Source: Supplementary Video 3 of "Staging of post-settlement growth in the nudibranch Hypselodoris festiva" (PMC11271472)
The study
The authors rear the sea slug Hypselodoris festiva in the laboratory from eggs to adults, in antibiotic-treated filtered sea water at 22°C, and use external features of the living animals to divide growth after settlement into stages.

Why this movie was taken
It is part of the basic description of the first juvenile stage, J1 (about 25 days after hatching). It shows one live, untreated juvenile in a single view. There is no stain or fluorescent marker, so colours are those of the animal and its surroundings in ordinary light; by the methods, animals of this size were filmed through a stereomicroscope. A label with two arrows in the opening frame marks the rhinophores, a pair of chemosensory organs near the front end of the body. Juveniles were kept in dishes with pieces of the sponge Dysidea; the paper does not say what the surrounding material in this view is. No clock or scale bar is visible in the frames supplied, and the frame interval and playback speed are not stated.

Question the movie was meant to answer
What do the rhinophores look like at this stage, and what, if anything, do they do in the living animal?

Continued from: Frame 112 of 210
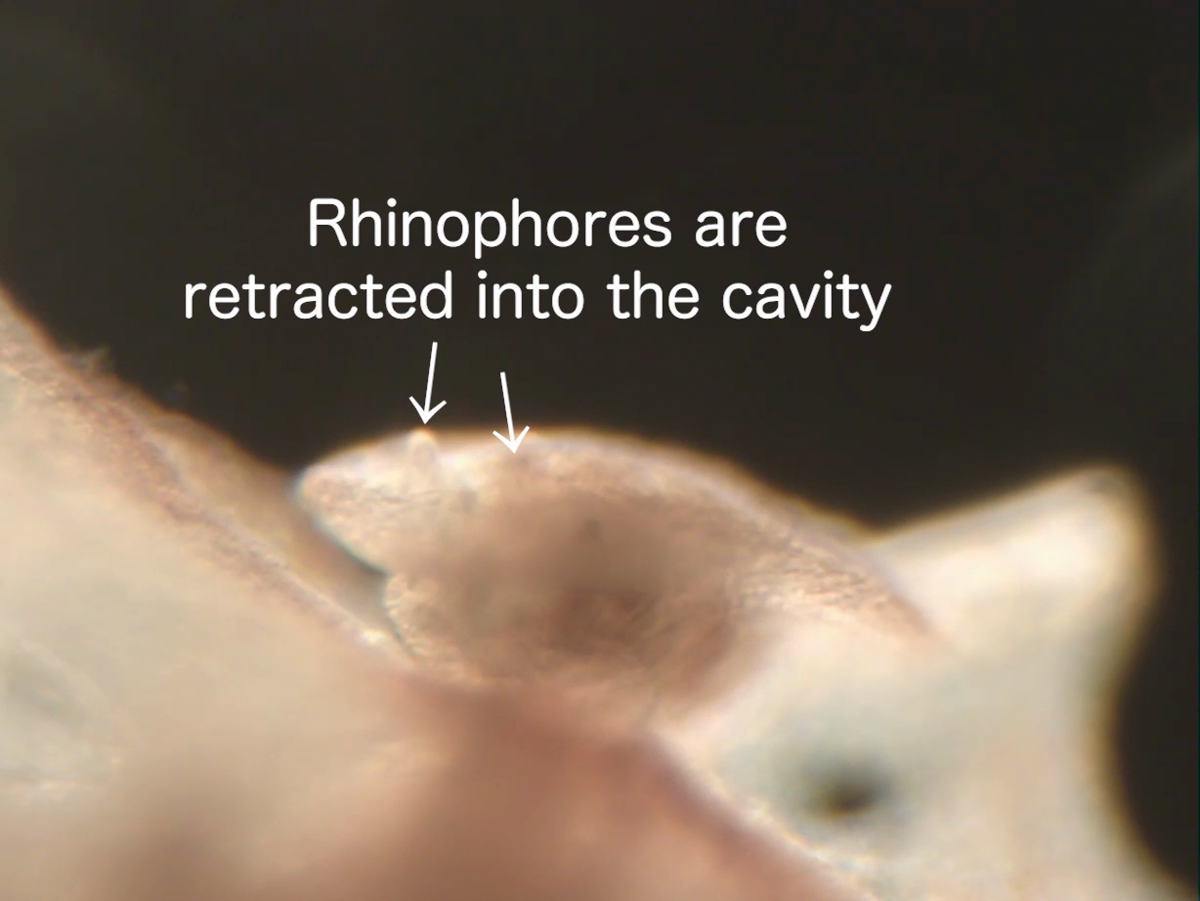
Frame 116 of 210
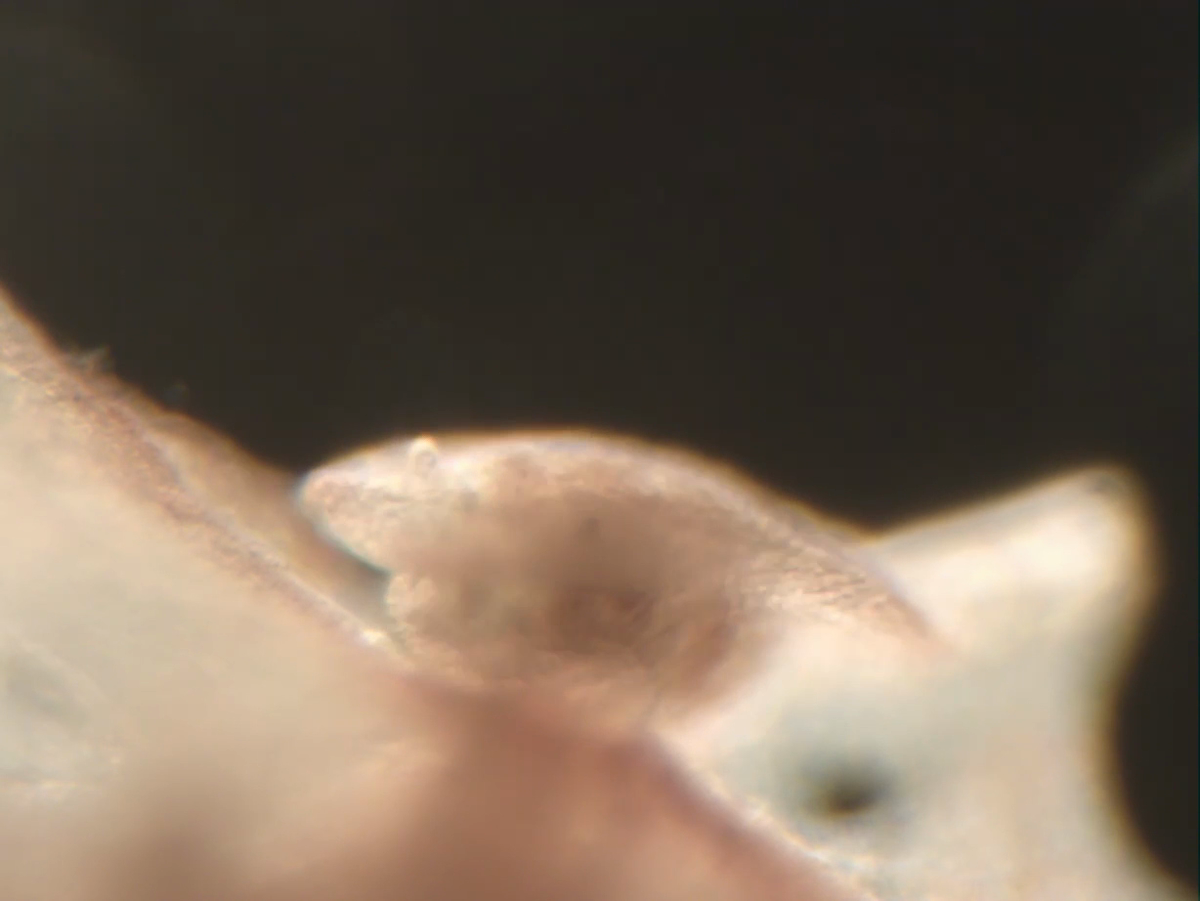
The juvenile keeps both rhinophores withdrawn as the label clears. The front one is again a compact, rounded knob at the mantle surface, in place of the softer column seen under the label. This is not good evidence that it has been pulled deeper, because the picture is practically the same, in every part of the animal, as the one shown just before the label appeared. Either the tentacle, mantle and mouth all returned to exactly the same position, or, more likely, the recording simply picks up where it left off and the labelled still came from another moment.

The front knob has a faint ring-like outline. This could be the folded tip or the edge of the recess around it, and the view cannot separate the two. Nothing projects at the second site, now clear of its arrow, so that tentacle does look hidden. Neither rhinophore has begun to re-extend, leaving reversibility untested.

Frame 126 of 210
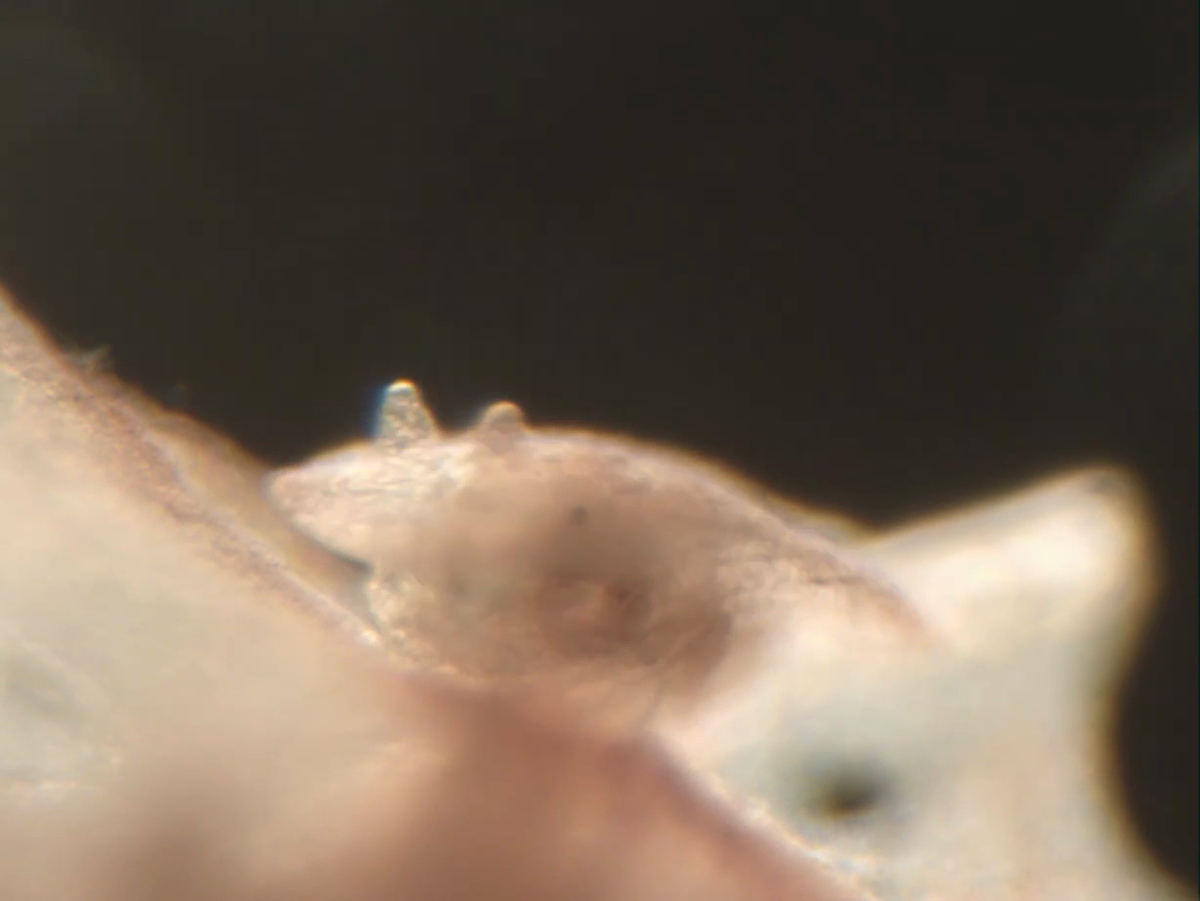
The juvenile pushes both rhinophores back out, showing that J1 retraction is reversible. One view has them withdrawn; in the next distinct view the front one is a narrow cone and the rear one a low dome, and in the one after that the front one is a blunt peg. Too few separate moments are shown to tell how fast this is. Retractor muscle probably relaxes while body-fluid pressure refills the tentacles. The mantle front also edges forward, so body-wall contraction may help supply that pressure, but a head shift alone cannot explain two hidden tentacles reappearing.

While half out, the front rhinophore shows an inner fold or core, perhaps tissue still unfolding or muscle and nerve; it gives way to a coarse surface as the tentacle lengthens. That texture is not clearly lamellar. The rear one remains about half as tall as the front, but it already looked that low just before withdrawal, so by the end both have regained roughly the visible height they had then. Its lowness is therefore not a sign that it refills more slowly. The mouth stays near the sponge, and no trigger for re-extension is visible.

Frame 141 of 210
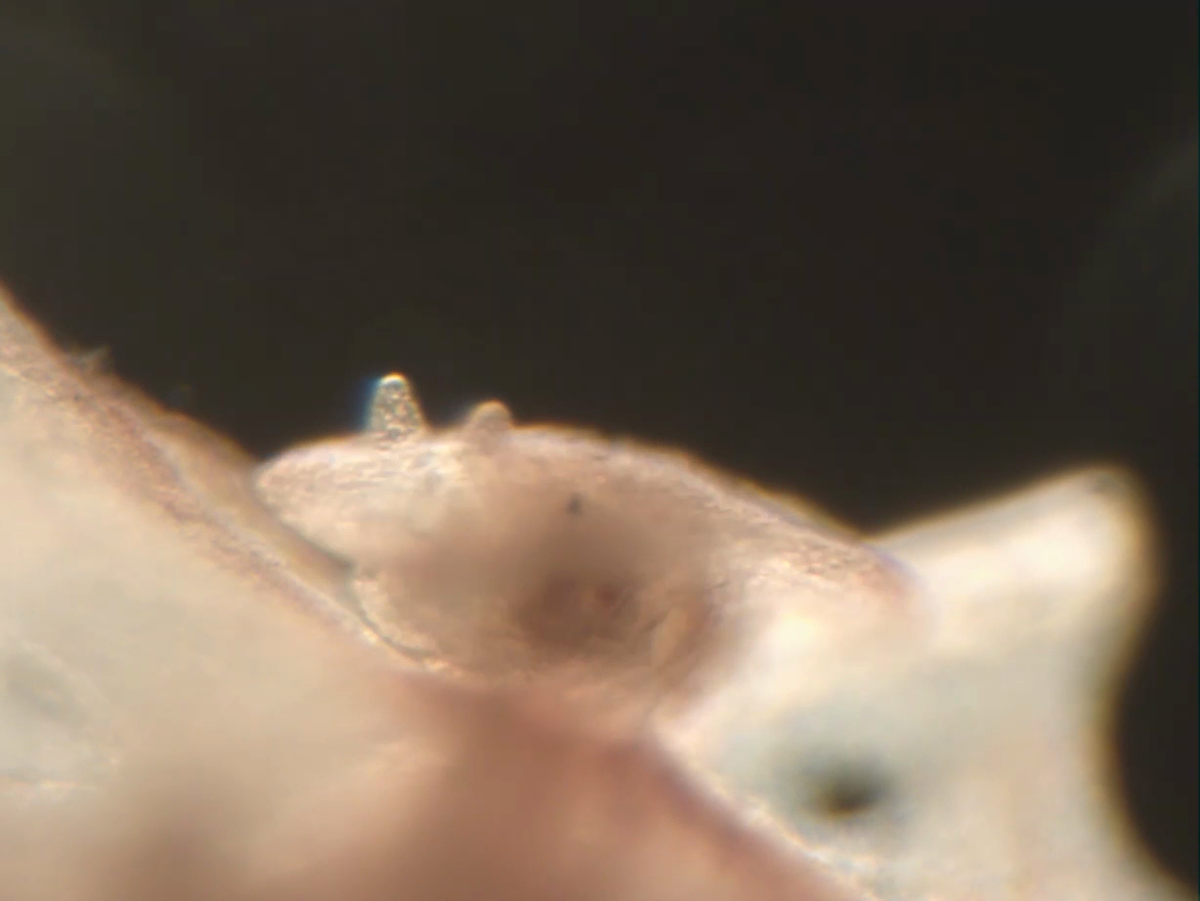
The juvenile goes on lengthening its front rhinophore slightly after re-extending it, then eases its body forward with both tentacles out. The front peg gains roughly another sixth in visible height early in the interval and then levels off, so refilling by body fluid probably continues for a while before it is complete. The rear one rises a little into a more peaked dome, then sits lower again as the body shifts. Partial concealment by the mantle, tilt, or weaker extension could each keep it low.

Late in the interval the mantle front, the mouth region and both tentacles move forward together, while a pale patch within the dark internal mass disappears and another appears behind it. Body-wall and foot muscle probably pull the trunk forward and displace the viscera, though rolling or focus could alter the internal view.

A small dark spot behind the rhinophores is probably an eye beneath the skin. In another nudibranch, Aeolidiella, the juvenile rhinophores arise just in front of the eyes (PMC2822759), and the authors' movie of a J2 *H. festiva* shows a pair of similar spots flanking the front of the digestive gland. The front tentacle looks grainy, without clear stacked lamellae.

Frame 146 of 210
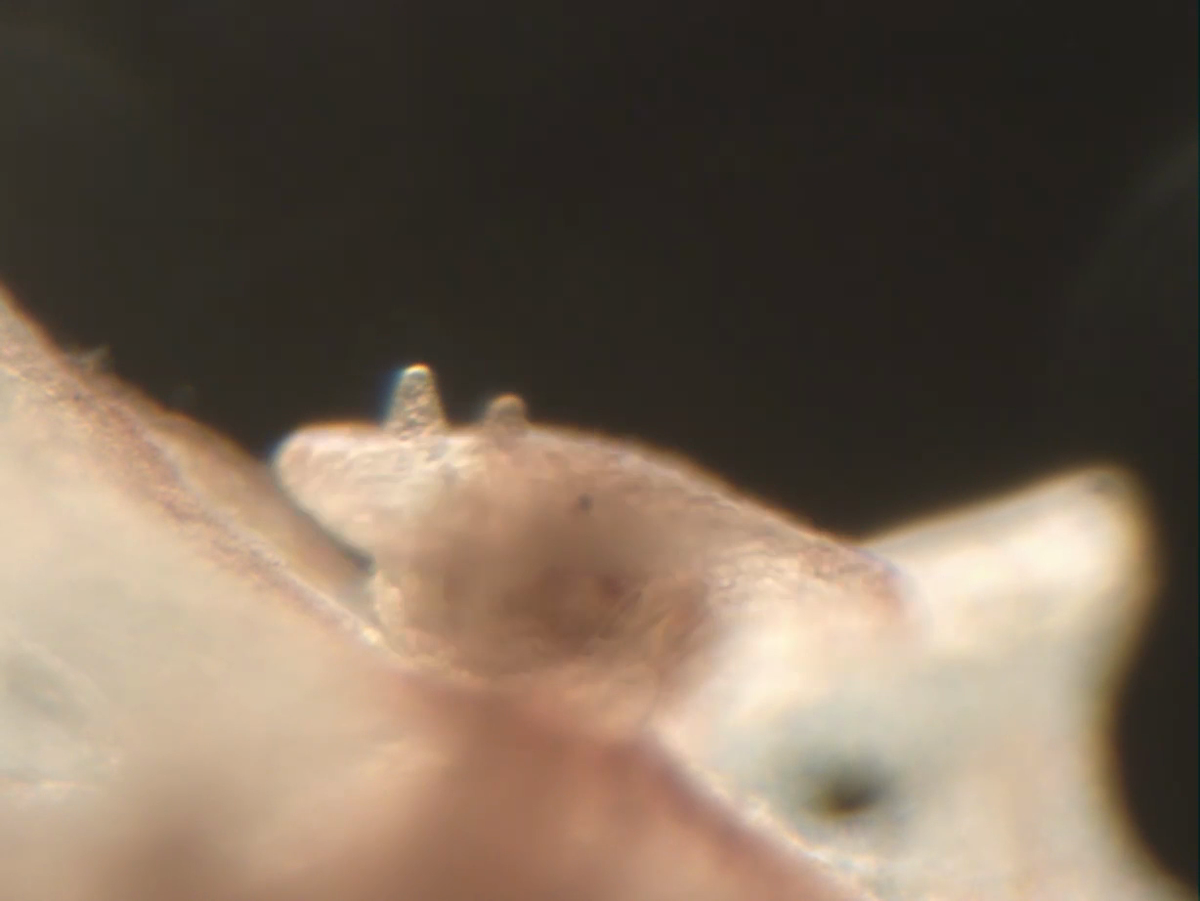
The juvenile draws its head back toward the trunk while keeping both rhinophores out. Between one distinct view and the next, the mantle front, mouth lobe and both tentacles shift back and slightly up, widening the gap to the sponge. The tail end barely moves, so the front of the body has probably been shortened by longitudinal body-wall muscle, perhaps with some rolling. The movie repeats each picture several times before changing, so neither stillness nor suddenness can be read into this, and the speed is unknown.

The front rhinophore keeps nearly its full length, so pulling back the head does not by itself trigger withdrawal of that tentacle; its retractor seems able to act separately from the body wall. The rear tip rises a little, but less than the front one, so it is probably just carried up with the head; this does not separate partial concealment from weak extension. The dark spot moves back too, about half as far as the front tentacle, placing it in the animal's own tissue, as an eye would be, without proving that it is one.

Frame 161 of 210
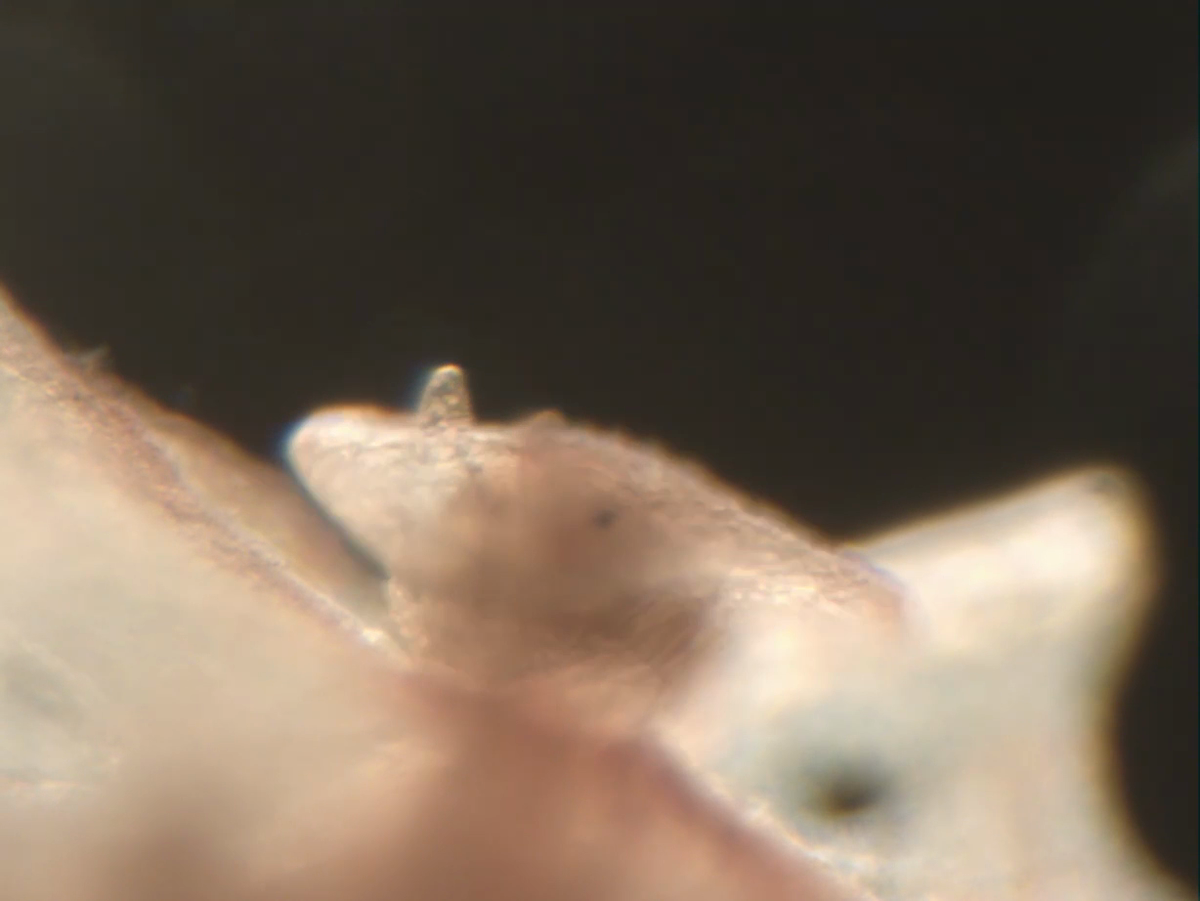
The juvenile loses most of one rhinophore from view while keeping the other out. The rear tentacle sinks from a rounded dome to a slight bump as the head shifts back, whereas the front one keeps nearly its full length. This contrasts with the earlier paired withdrawal. The rear tip drops clearly, while the mantle outline behind it rises only slightly, so the mantle rising to cover it explains little of the loss. One retractor muscle may have contracted alone, implying separate control of each side. The dark spot drifts back and down by about as much as the tip drops, and detail in the internal mass changes, so tilting of the head could account for part of it; one-sided retraction is favoured but not established.

At the end, body-wall muscle probably draws the head back again and tips the mantle front up, deepening the cleft above the mouth. The lower mouth region stays close to the sponge, without visible rasping. The front rhinophore remains grainy rather than clearly lamellar.

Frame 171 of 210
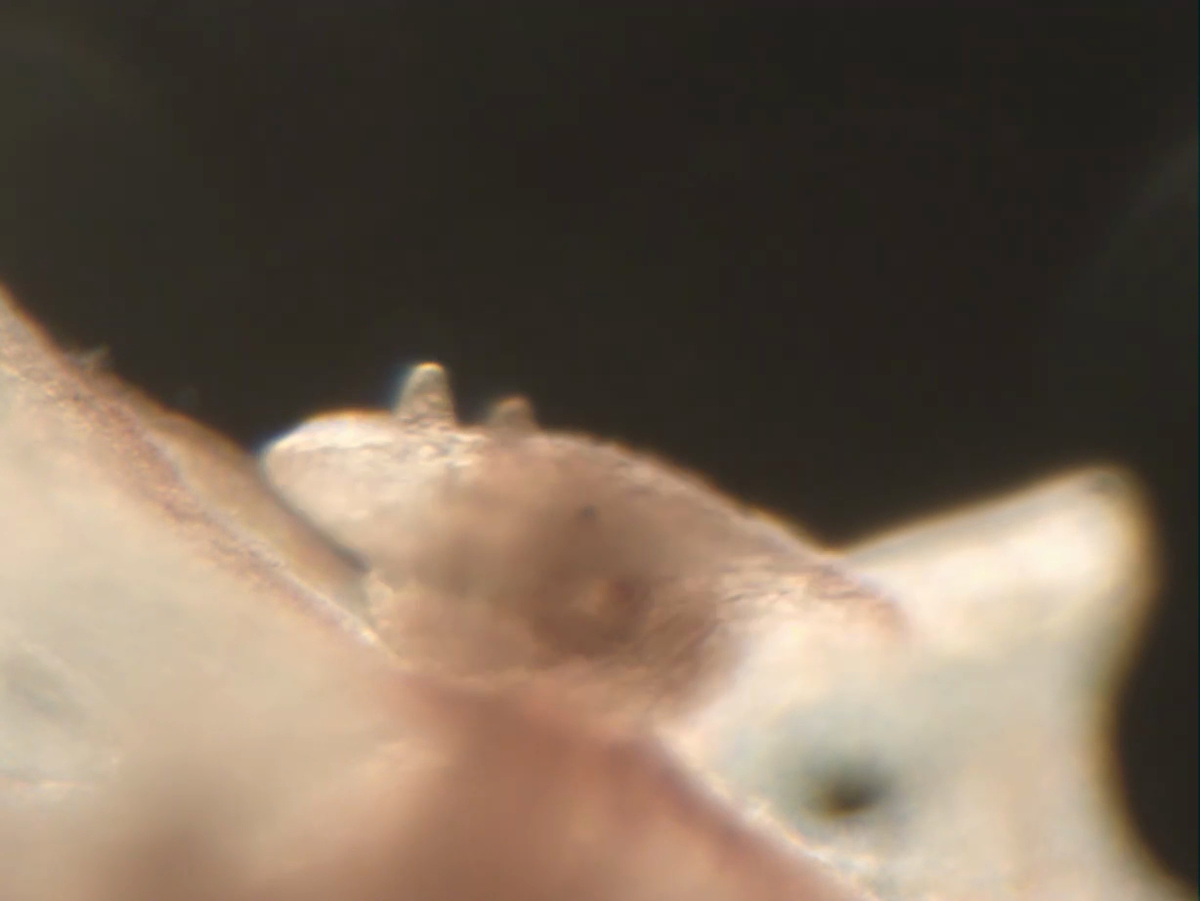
The juvenile eases its head forward again, and its rear rhinophore comes back into view. Foot and body-wall muscle probably extend the front of the body, in a forward shift that runs across successive views. The rear tentacle is first a small rounded bump above the mantle, then a short peg. The mantle front and mouth region advance together along the sponge, narrowing the cleft between them and the sponge, with no visible rasping.

The rear tip itself rises while the front tip stays level. In the first step the mantle outline beside it does not drop; in the second it does, so uncovering by the mantle can account only for part of the gain in visible height. The dark spot, probably an eye, moves forward and slightly up, and a pale patch emerges within the dark internal mass, so the body is also changing its tilt. Re-extension of that tentacle, combined with the head movement, fits best and leaves one-sided control of the retractors possible. The front rhinophore keeps its length throughout, so advancing the head does not require withdrawing it.

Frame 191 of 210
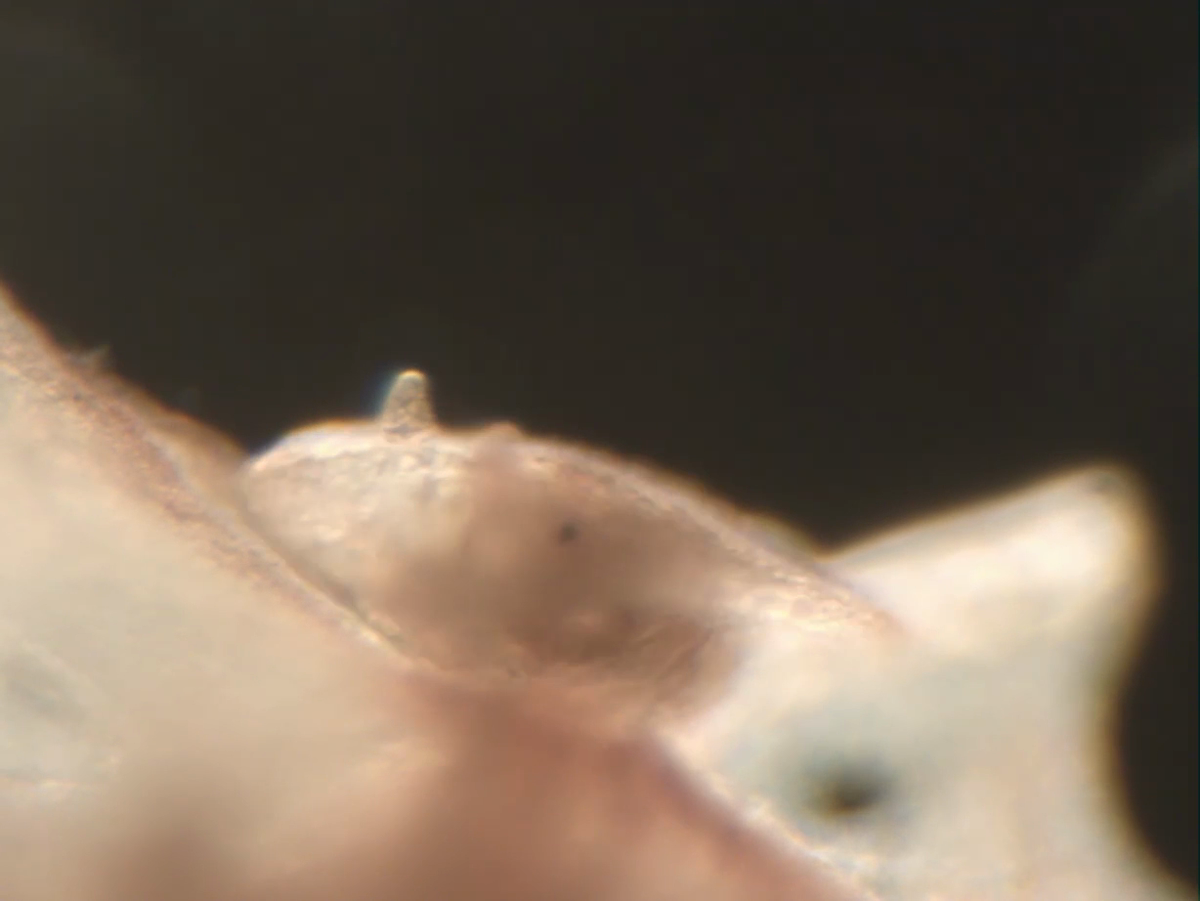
The juvenile lowers its front end toward the sponge while the rear rhinophore sinks from view again and the front one stays out at nearly full length. The head first moves forward with the rear peg unchanged in height. Then, as the front tentacle hardly moves, the rear one fades to a faint, blurred bump and is gone in the next view; a small bump is back by the end, either its tip or raised mantle. Body-wall and foot muscle probably carry the mantle front forward and down, nearly closing the cleft above the mouth; no rasping is visible.

The mantle outline beside the tentacle falls slightly as it vanishes, so the mantle does not rise to cover it. The dark spot sinks at the same time and sharpens, suggesting tissue near the viewer's side; a simple roll in that direction should have raised the far tentacle. One-sided retraction is therefore the better explanation, implying that the two retractors can act separately. Lowering of the whole front end contributes, and local deformation of the mantle could still help hide the tentacle, since internal detail also shifts and no pocket is resolved.

